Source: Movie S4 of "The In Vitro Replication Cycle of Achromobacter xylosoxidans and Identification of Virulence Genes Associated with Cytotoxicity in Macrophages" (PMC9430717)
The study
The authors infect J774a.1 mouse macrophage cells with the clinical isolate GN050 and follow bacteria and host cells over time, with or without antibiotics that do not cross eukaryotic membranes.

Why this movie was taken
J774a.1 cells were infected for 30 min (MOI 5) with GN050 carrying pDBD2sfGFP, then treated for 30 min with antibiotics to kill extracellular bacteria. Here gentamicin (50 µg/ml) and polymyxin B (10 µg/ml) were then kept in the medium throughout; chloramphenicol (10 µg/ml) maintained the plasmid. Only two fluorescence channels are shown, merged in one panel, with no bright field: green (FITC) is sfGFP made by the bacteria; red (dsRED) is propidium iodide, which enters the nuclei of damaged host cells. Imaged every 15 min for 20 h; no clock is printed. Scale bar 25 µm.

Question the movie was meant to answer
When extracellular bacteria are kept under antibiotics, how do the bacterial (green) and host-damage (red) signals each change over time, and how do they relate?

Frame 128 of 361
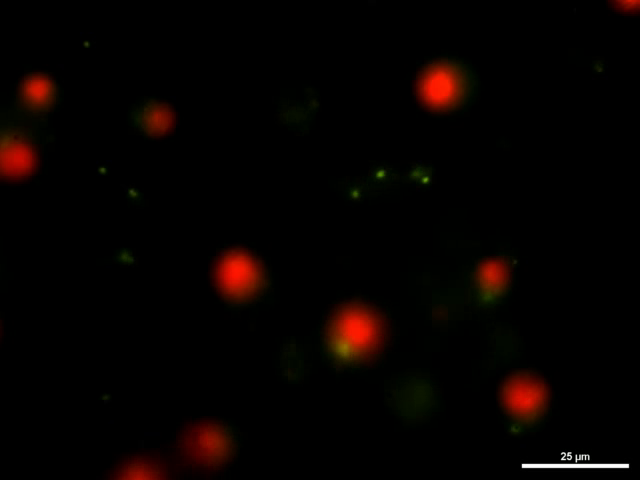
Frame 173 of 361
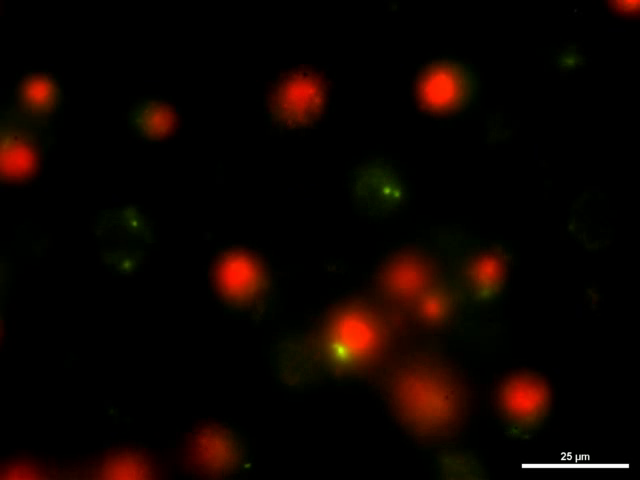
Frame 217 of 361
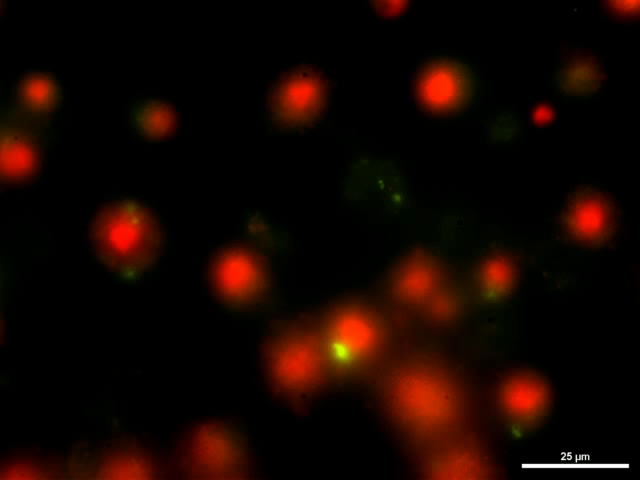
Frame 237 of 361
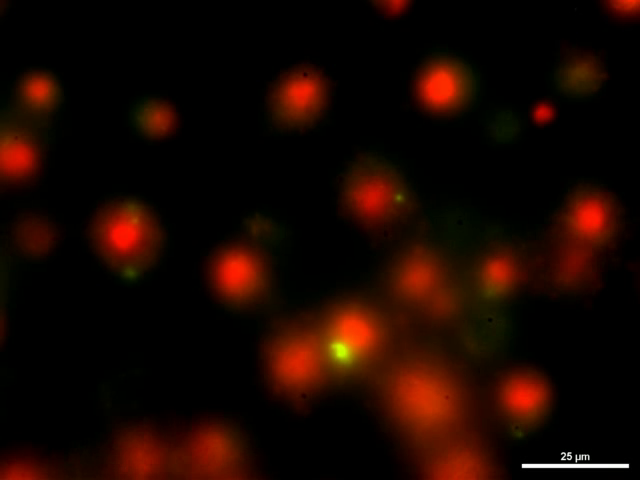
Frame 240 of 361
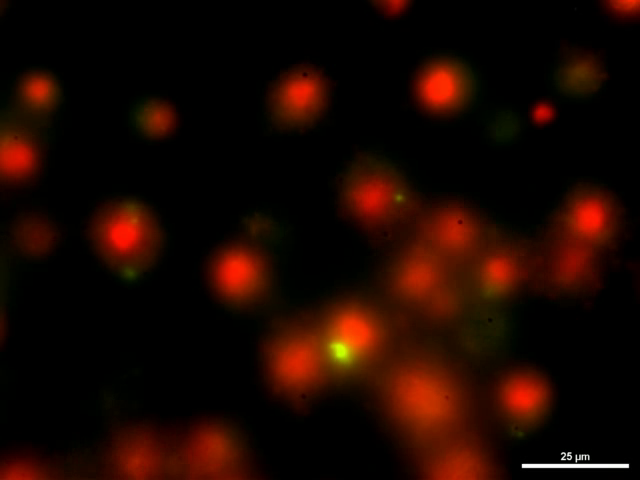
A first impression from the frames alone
One bacterial cluster expands for about 13 h in a permeable host under constant gentamicin and polymyxin B. Seen: the patch starts as a small streak beside the stained nucleus and becomes the only large sfGFP body, still widening at the last frame. The notes measure its core at about 5 µm near frame 237 and 9 µm at frame 361. Established: loss of the plasma membrane should remove the main barrier that shields bacteria from these drugs. Inference: if the width were a true diameter of a rounded body, volume would rise about six-fold in roughly 7 h, or a doubling near 2.5-3 h. That fits slow growth in a shelter or under tolerance. Saturation and glare could inflate it.

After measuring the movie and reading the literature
One bacterial cluster grows despite constant antibiotics
In one field of a movie meant to show that antibiotics stop bacteria from multiplying after their host macrophages die, one clump of bacteria beside a dead macrophage's nucleus keeps brightening for about 13 hours while the clearly visible bacteria in the four other cells measured fade.

When a macrophage infected with Achromobacter dies, its leaky membrane should let gentamicin and polymyxin B reach the bacteria inside. The source paper uses this movie to say that bacteria then do not multiply: "no increase in GFP signal". For most bacteria in this field that holds. Four hosts show a clear green spot; in three it fades, though one spot in the upper cell persists.

The fourth does the opposite. A faint spot is visible by frame 69 and lies inside an intact cell outline at frames 105-114. Propidium iodide enters at about frame 119-121. The green body stays against the stained nucleus and brightens until the end, about 13 h later. This is one cluster, at 1 of 33 stained nuclei, in one field.

The first reader was right to worry about saturation. Brightening the frame-173 image and clipping it predicts the saturated area at frame 325 almost exactly (268 against 271 px). Most of the widening can be glare and gives no volume. The unsaturated flank still rises 5.6-7.8-fold in 10.4 h, or 11-15-fold after a plausible correction for red bleed, while isolated dead nuclei gain only 1.3-1.5-fold. Doubling is about 2.7-4.2 h. Constant sfGFP is refuted; bacterial number was not measured, and the late edge spread is small and not seen in every direction. Growth looks likely, but whether it is slower than without drug cannot be told.

Why it grows is untested. A less susceptible founder is my leading guess: polymyxin heteroresistance is common in Achromobacter, and multidrug resistance prevented a gentamicin assay elsewhere. The ten-fold CFU loss under drug (Fig 1C) and the fading neighbours speak against uniform resistance. Shelter in a vacuole, debris or clump remains open, but three of four clear hosts gave no such protection. Susceptibility tests on survivors and membrane markers would be needed.

The paper does not report the event. Its GFP trace is a whole-image intensity and flat, and its stills appear to crop this field just left of the cluster. Figs 2, 6 and 8 do not show growth under constant drug. Nearby results are known: UPEC clusters in bladder cells occasionally keep growing in ampicillin, and M. tuberculosis grows as clumps in dead macrophages. What is left is one measured exception to a published statement, in a new species and drug setting, of unknown cause.

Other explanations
1. Shelter by a surviving vacuole, debris or clump density: about 35%, untested. For: the cluster stays against the nucleus, and low red excess suggests most of its bacteria exclude PI, which resistance would also give. Against: bacteria in the other 3 clear hosts fade; TEM in the paper shows single or few bacteria per vacuole, no large vacuole of bacteria, up to 7 h and after a drug pulse only.
2. Glare or saturation with constant sfGFP: rejected for brightness (unsaturated flank), accepted as the main source of the apparent width.
3. More sfGFP per bacterium without division: about 10%, not separable here. Chloramphenicol is present for the plasmid; other bacteria dim.
4. PI bleed-through or haze: rejected as the source; control nuclei rise 1.3-1.5x, and correcting for it raises the growth estimate. It does contaminate the jump at frames 125-134.
5. Focus change or arrival of more bacteria: under 5%. Body stationary and rise steady; no arriving object noticed.
6. Drug decay over 20 h as sole cause: about 10%. Growth is early and neighbours fade.

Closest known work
Nearest in kind: PMC8354636 (passages opened), UPEC communities in bladder epithelial cells, time-lapse: clearance by ampicillin is delayed or absent, and "in few cases" growth continues in the drug. Same: rare cell-associated clusters growing under drug. Differs: species, epithelial host, ampicillin, and no host shown PI-permeable in the passages read.
PMC5319838 (passages opened): M. tuberculosis grows as a clump in dead macrophages, 90 of 92, median doubling 24.7 hr. Same: clump in a corpse. Differs: species, rate, not under drug in passages read.
PMC13522540 (passages opened): rare fast-growing M. tuberculosis in macrophages evades antibiotics. Differs: species, other drugs.
PMC9927164 (passages opened): polymyxin B resistance and heteroresistance in Achromobacter; no host cell, GN050 not named in passages read.
PMC7614980 (passages opened): Achromobacter in human macrophages; tried drug combinations were toxic or killed intracellular bacteria on membrane rupture, the opposite outcome.
PMC10353400 (passages): GN050 in mice; no susceptibility found. PMC7309624: not available.
Left as new: one Achromobacter example, in a PI-permeable macrophage, under gentamicin plus polymyxin B, against the source paper's statement.

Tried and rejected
First crop missed the cluster; redone. My first report said doubling was slower than the first reader's figure and perhaps slower than without drug; both withdrawn. Bleed correction gives 2.7-3.0 h at 0.25-0.15, and at matched late frames (263-361) the drug cluster (3.8-5.6 h) and the no-drug cluster (3.9-5.3 h) are alike uncorrected. Earlier frames are shorter for the no-drug cluster (1.6-2.7 h) than for this one at frames 173-263 (2.8-5.7 h), but bleed, haze and display scale differ. Whole-field green is mostly haze: the cluster region holds 15-18% from frame 151. Bright-field texture gave no clear body outline. Contour sharpness was inconclusive before frame 341. Two specks on open substrate, from about frames 309 and 333, persist without clear growth; origin unknown.

